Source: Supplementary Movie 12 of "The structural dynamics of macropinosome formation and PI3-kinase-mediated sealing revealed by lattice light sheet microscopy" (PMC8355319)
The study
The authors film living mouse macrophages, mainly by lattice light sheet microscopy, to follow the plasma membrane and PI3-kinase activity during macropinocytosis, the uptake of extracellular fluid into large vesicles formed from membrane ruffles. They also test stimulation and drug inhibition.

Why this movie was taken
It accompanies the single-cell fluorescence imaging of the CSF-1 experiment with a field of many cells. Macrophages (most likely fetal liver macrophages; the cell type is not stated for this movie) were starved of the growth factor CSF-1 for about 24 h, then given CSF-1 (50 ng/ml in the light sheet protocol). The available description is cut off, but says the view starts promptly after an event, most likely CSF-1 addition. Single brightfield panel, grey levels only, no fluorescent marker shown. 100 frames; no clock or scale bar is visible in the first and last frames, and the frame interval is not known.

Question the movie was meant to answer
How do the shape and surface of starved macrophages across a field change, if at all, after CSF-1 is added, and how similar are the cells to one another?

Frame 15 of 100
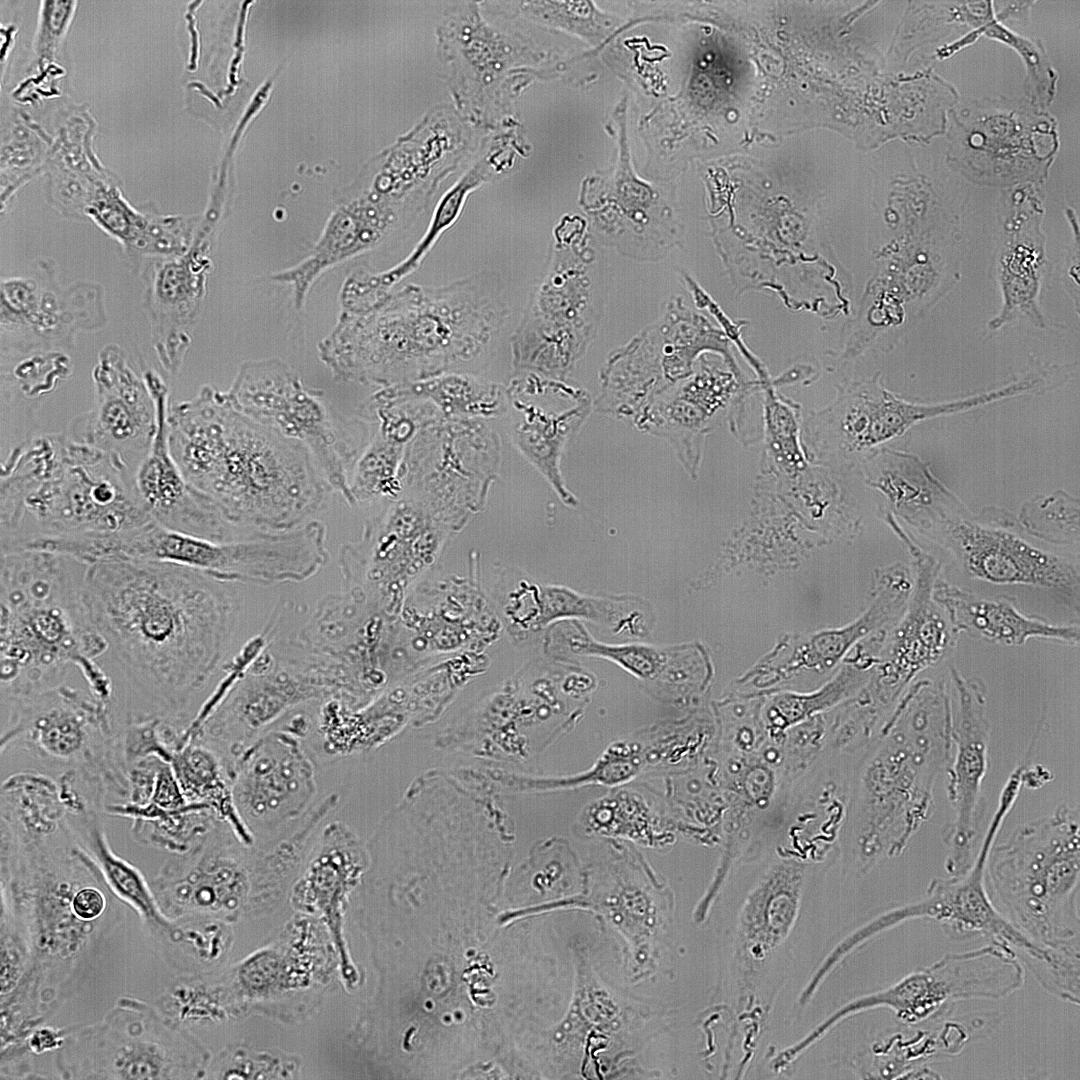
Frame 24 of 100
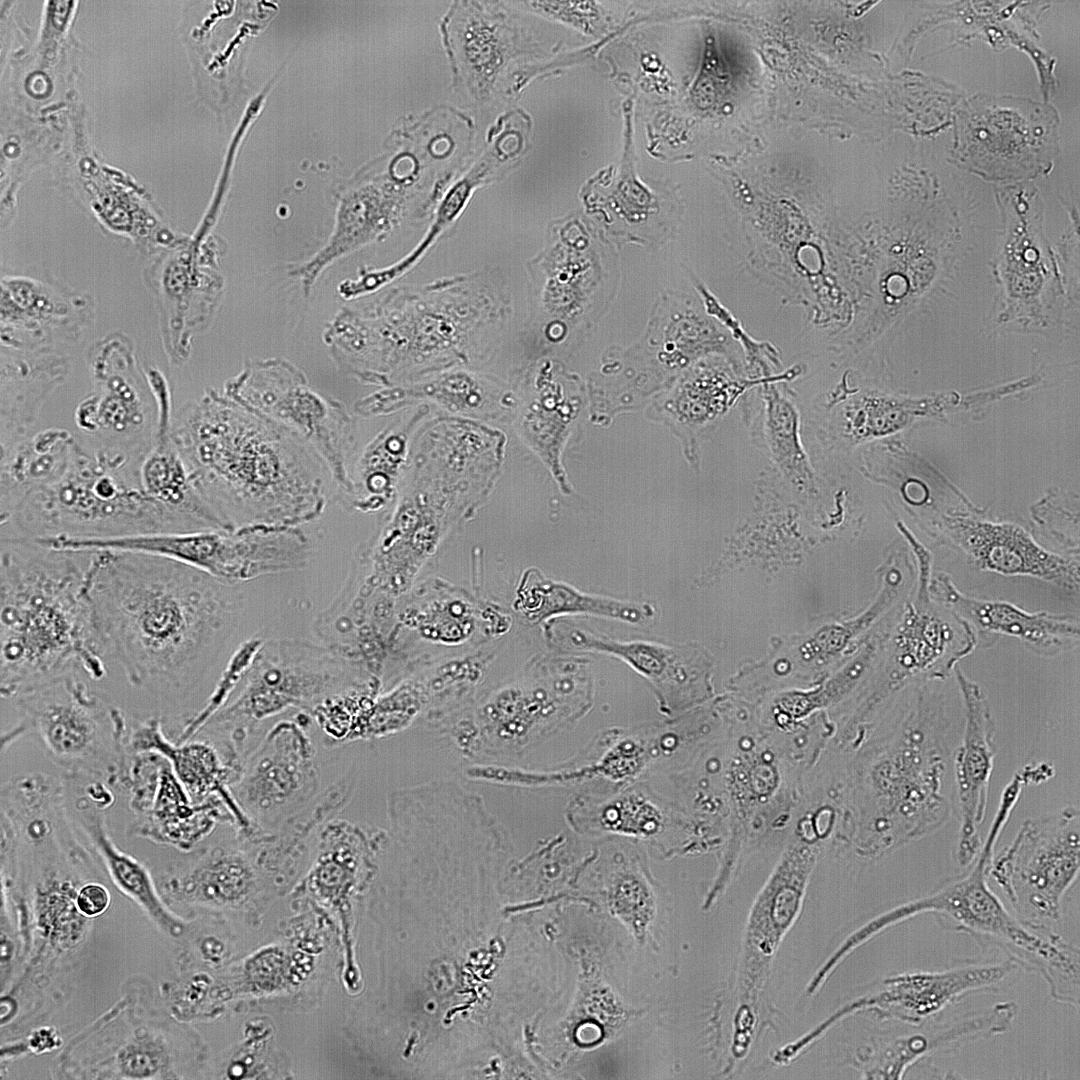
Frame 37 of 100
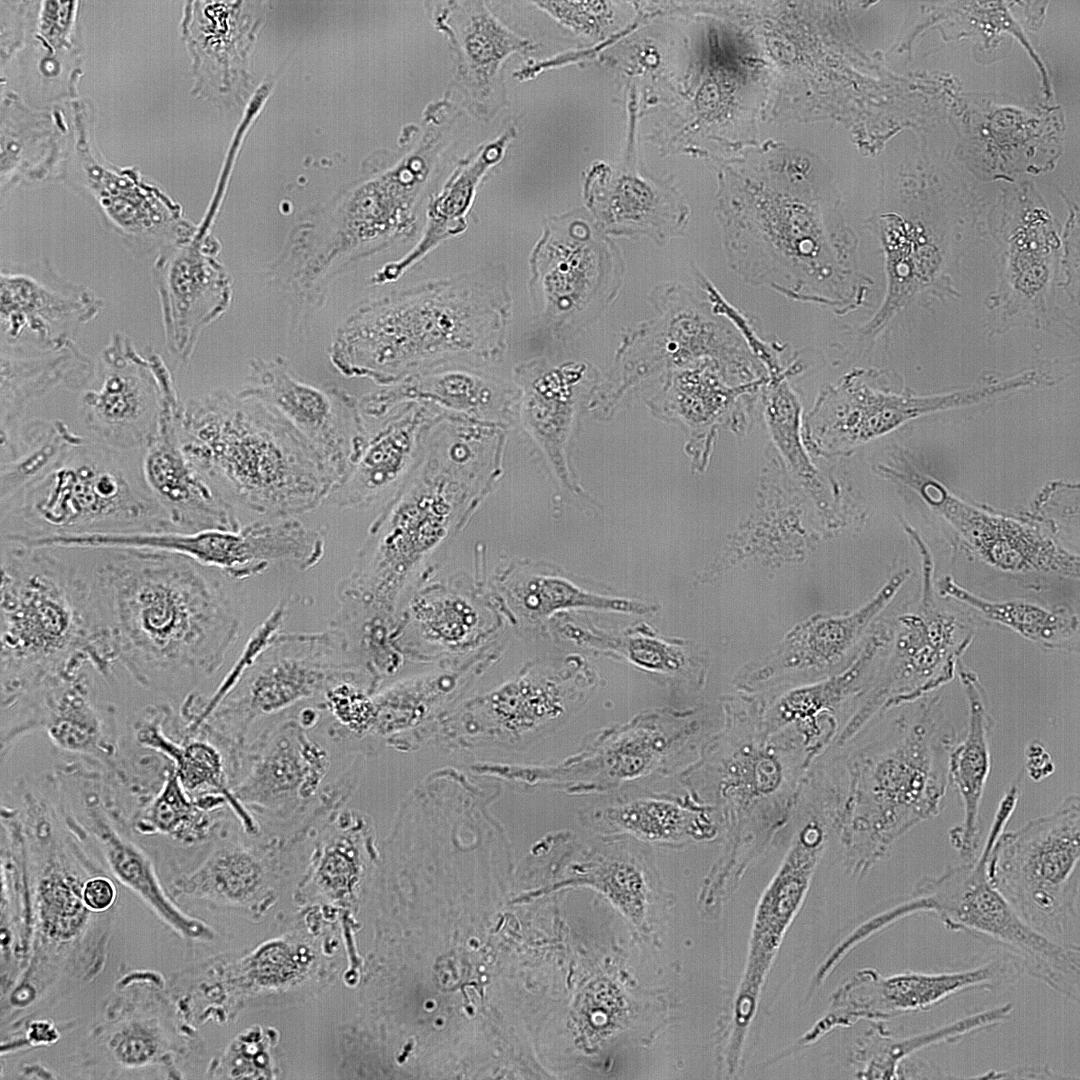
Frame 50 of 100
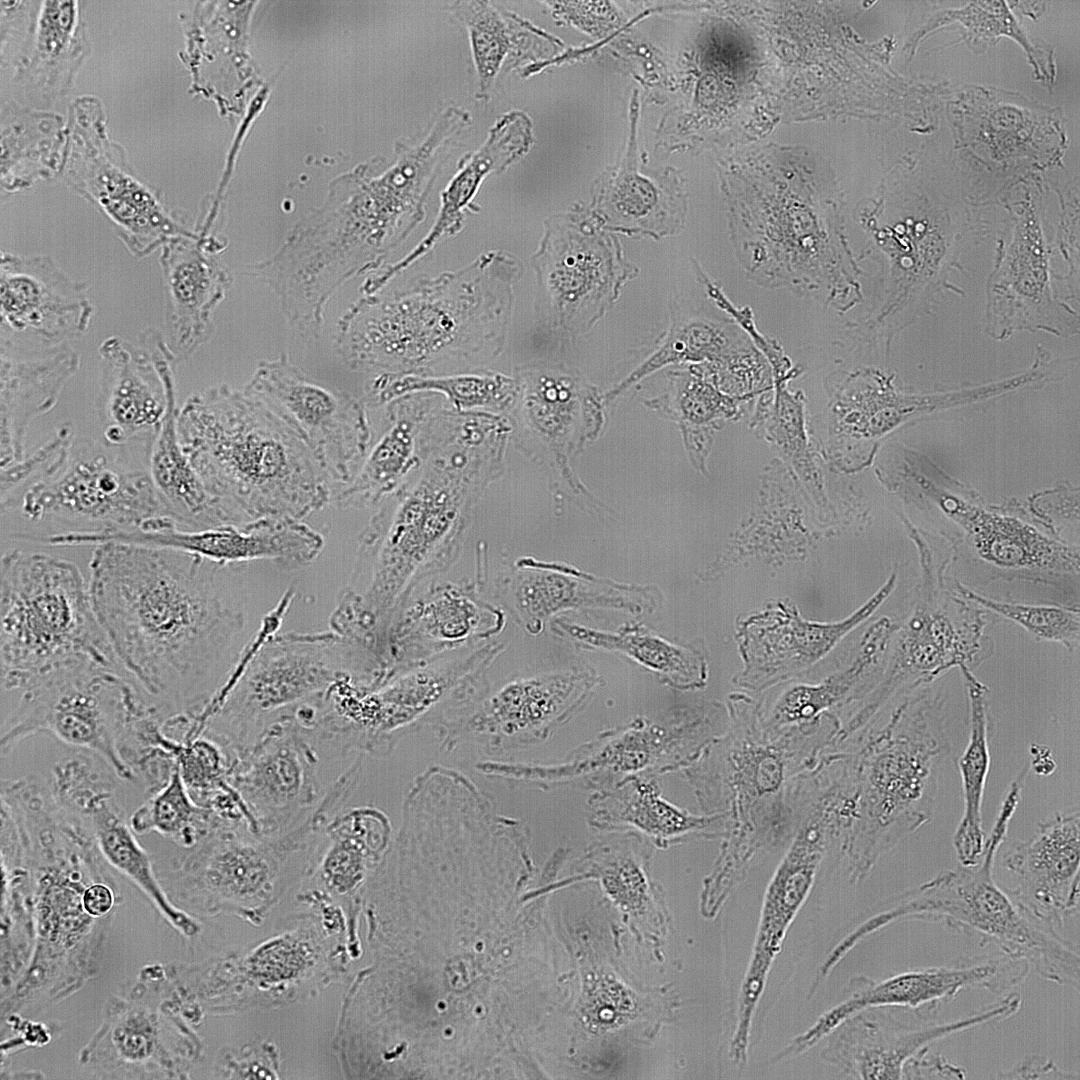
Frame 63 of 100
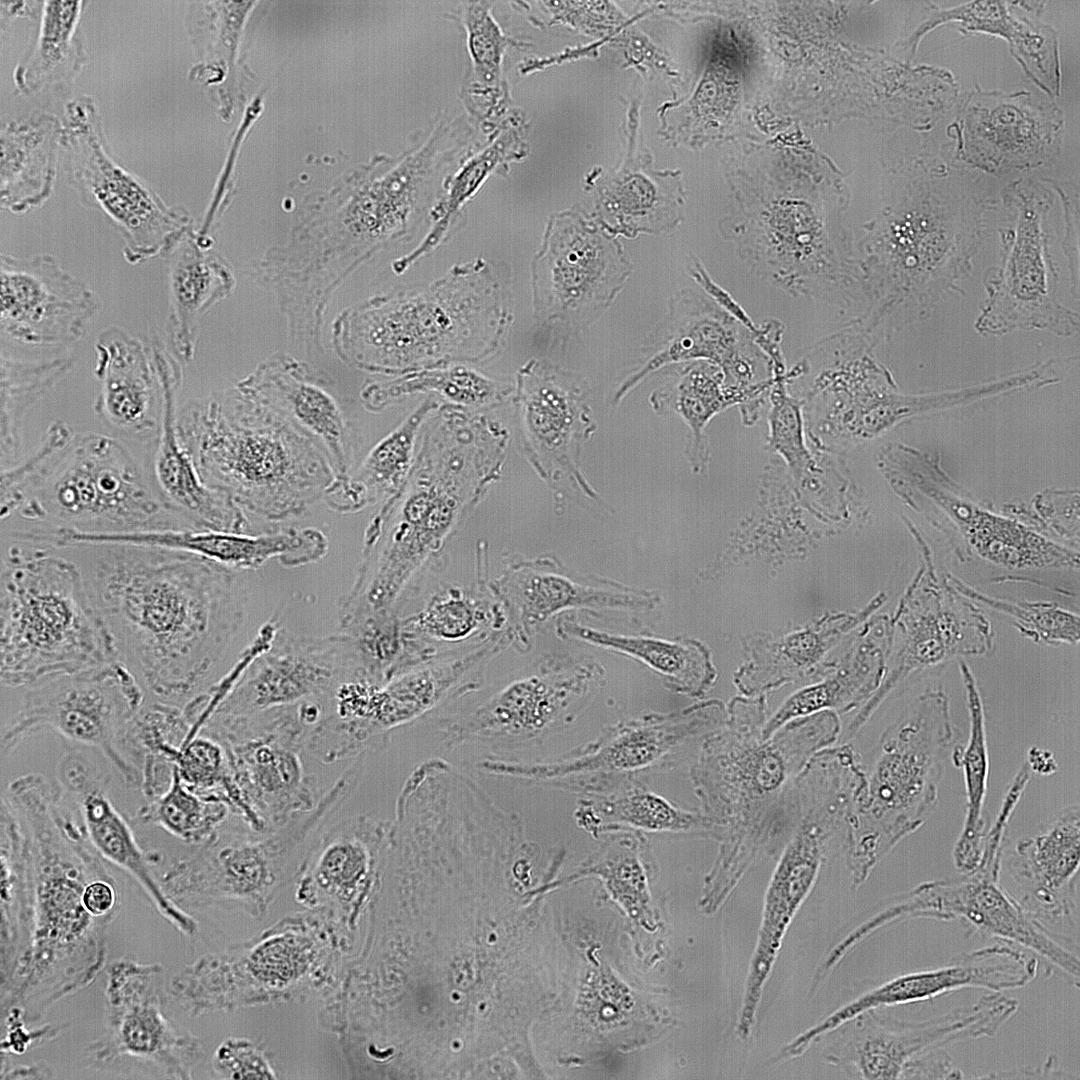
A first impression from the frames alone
A macrophage process draws back and appears to leave its bulbous tip behind as a stationary fragment. In the early frames a long oblique process ends in a bulb. Between about frames 20 and 37 the process shortens and thins, while a clump of small refractile bodies stays where the bulb was. The clump then barely moves through frame 100. Retracting cells are known to leave fibres and membrane-bound bodies on the substrate. A whole tip shed just after the large ruffling burst would be membrane loss by a route other than macropinocytosis, and the notes do not mention it. Separation is inferred: a thin tether could be invisible in brightfield, or the clump could be debris the tip was touching.

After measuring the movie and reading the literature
Retracting macrophage arm slides past a neighbouring clump
A macrophage arm that seemed to shed its tip had in fact shortened past a clump of small bodies that already lay beside it in the first frame, and what that clump is cannot be told from this movie.

What cannot be tested comes first: brightfield shows neither membrane nor origin, there is one event, and no brightfield movie without CSF-1 exists. So neither the nature of the clump nor any effect of CSF-1 can be settled.

The first reader asked whether a macrophage drew back a long arm and left its bulbous tip on the glass. Half of this is in the pixels. After removing drift, the arm's dark end moves about 43 px towards the cell body between frames 3 and 36. The clump stays within about 4 px in x and 8 px in y. The drift correction predicts an independent speck to within about 2 px in 8 of 8 frames.

What fails is the idea that the clump was the tip. In frame 1 the clump lies beside the shaft, which extends past it and continues as a faint thread. A bright line divides the two on at least 13 of 15 rows in 21 of 21 frames (1-21). As the arm shortens, its end slides down to the clump's level, so at low magnification the two look like one bulb. A beaded neck joins them in frames 22-27, then a gap opens. This meets the first reader's own refuting condition.

Some measurements limit this reading. The bright line could be an optical fringe, so a thin link is not excluded, and the neck leaves room for a small transfer of tip material. A strand crosses the gap in 71 of 71 frames from 30 to 100, but the regrowing arm enters the later ones. The distal thread is found in 20 of 20 frames up to frame 20 and mostly not after frame 27 (3 of 20, then 15 of 53), which speaks against a lasting fibre left behind. The clump is not inert: it puts out a lobe at frames 26-34 and loses self-similarity within ten frames, while a dark speck does not. Whether that is wobble, blebbing or active movement is untested.

It is not a general pattern here: 0 of 5 other process tips viewed left a clump. Movie 11 shows fibres and separate small bodies on the glass before CSF-1, so such bodies can occur without the stimulus.

The paper does not discuss it: text searches, Fig. 6, legends, supplement and review file concern ruffles and macropinosomes. The nearest paper opened reports about 30 nm membrane particles left by retracting macrophages (PMC6750930). With no shedding of a tip seen, nothing is left as new.

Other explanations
1. Whole tip shed during the movie (first reader): about 0.03. For: final gap and stationary clump. Against: clump distinct and shaft longer than it in frame 1.
2. Part of the tip shed onto the existing clump through the neck in frames 22-27: about 0.08. For: neck and new lobe at frames 26-34. Against: no measured net gain that the clipped mask can support. 
3. Stage drift or focus artefact: about 0.01. Against: registered data keep the effect.
ORIGIN OF THE CLUMP, a separate question within the main explanation, guesses not tested: dying-cell bodies or debris about 0.5; side cluster of this process formed before filming about 0.3 (for: contact and neck; against: clump not pulled as the shaft shortens); material of the right-hand neighbour about 0.2 (for: its edge nearly touches the clump in frame 1; against: a gap is already visible then).

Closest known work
NEAREST: PMC6750930 (opened): mouse macrophages leave about 30 nm plasma-membrane particles on the substrate when filopodia and lamellipodia retract. Same: macrophage protrusion drawing back on a substrate. Differs: particles far below brightfield resolution; here the clump predates the retraction.
PMC9786993 (opened): migrasomes, 0.5-3 micrometre vesicle-filled bodies on retraction fibres. Same: thin strand and vesicle-like bodies. Differs: no growth of the clump on a fibre is seen.
PMC4490561 (opened): apoptotic monocytes shed bodies from beaded protrusions. Same: granular bodies near a process. Differs: no dying cell or shedding was caught here.
Searches for tail and cell-fragment shedding by macrophages gave no matching title or abstract; none of those papers was opened.
LEFT AS NEW: nothing.

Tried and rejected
First close-up montage failed on colour scaling, redone in a check. First crop missed the tip. First speck track and texture controls were at wrong coordinates, repeated; the lower-left clump control stayed misplaced or mobile and is not used. Loss of texture does not show that the clump is alive: a ring-shaped body also falls to 0.43-0.74 at five frames. The reading of the distal thread as a lasting retraction fibre was dropped after a check. One of six crops of other processes showed no tip. Time and length were not calibrated: frame interval unknown. My first report gave one malformed paper id and one malformed call reference; both removed.

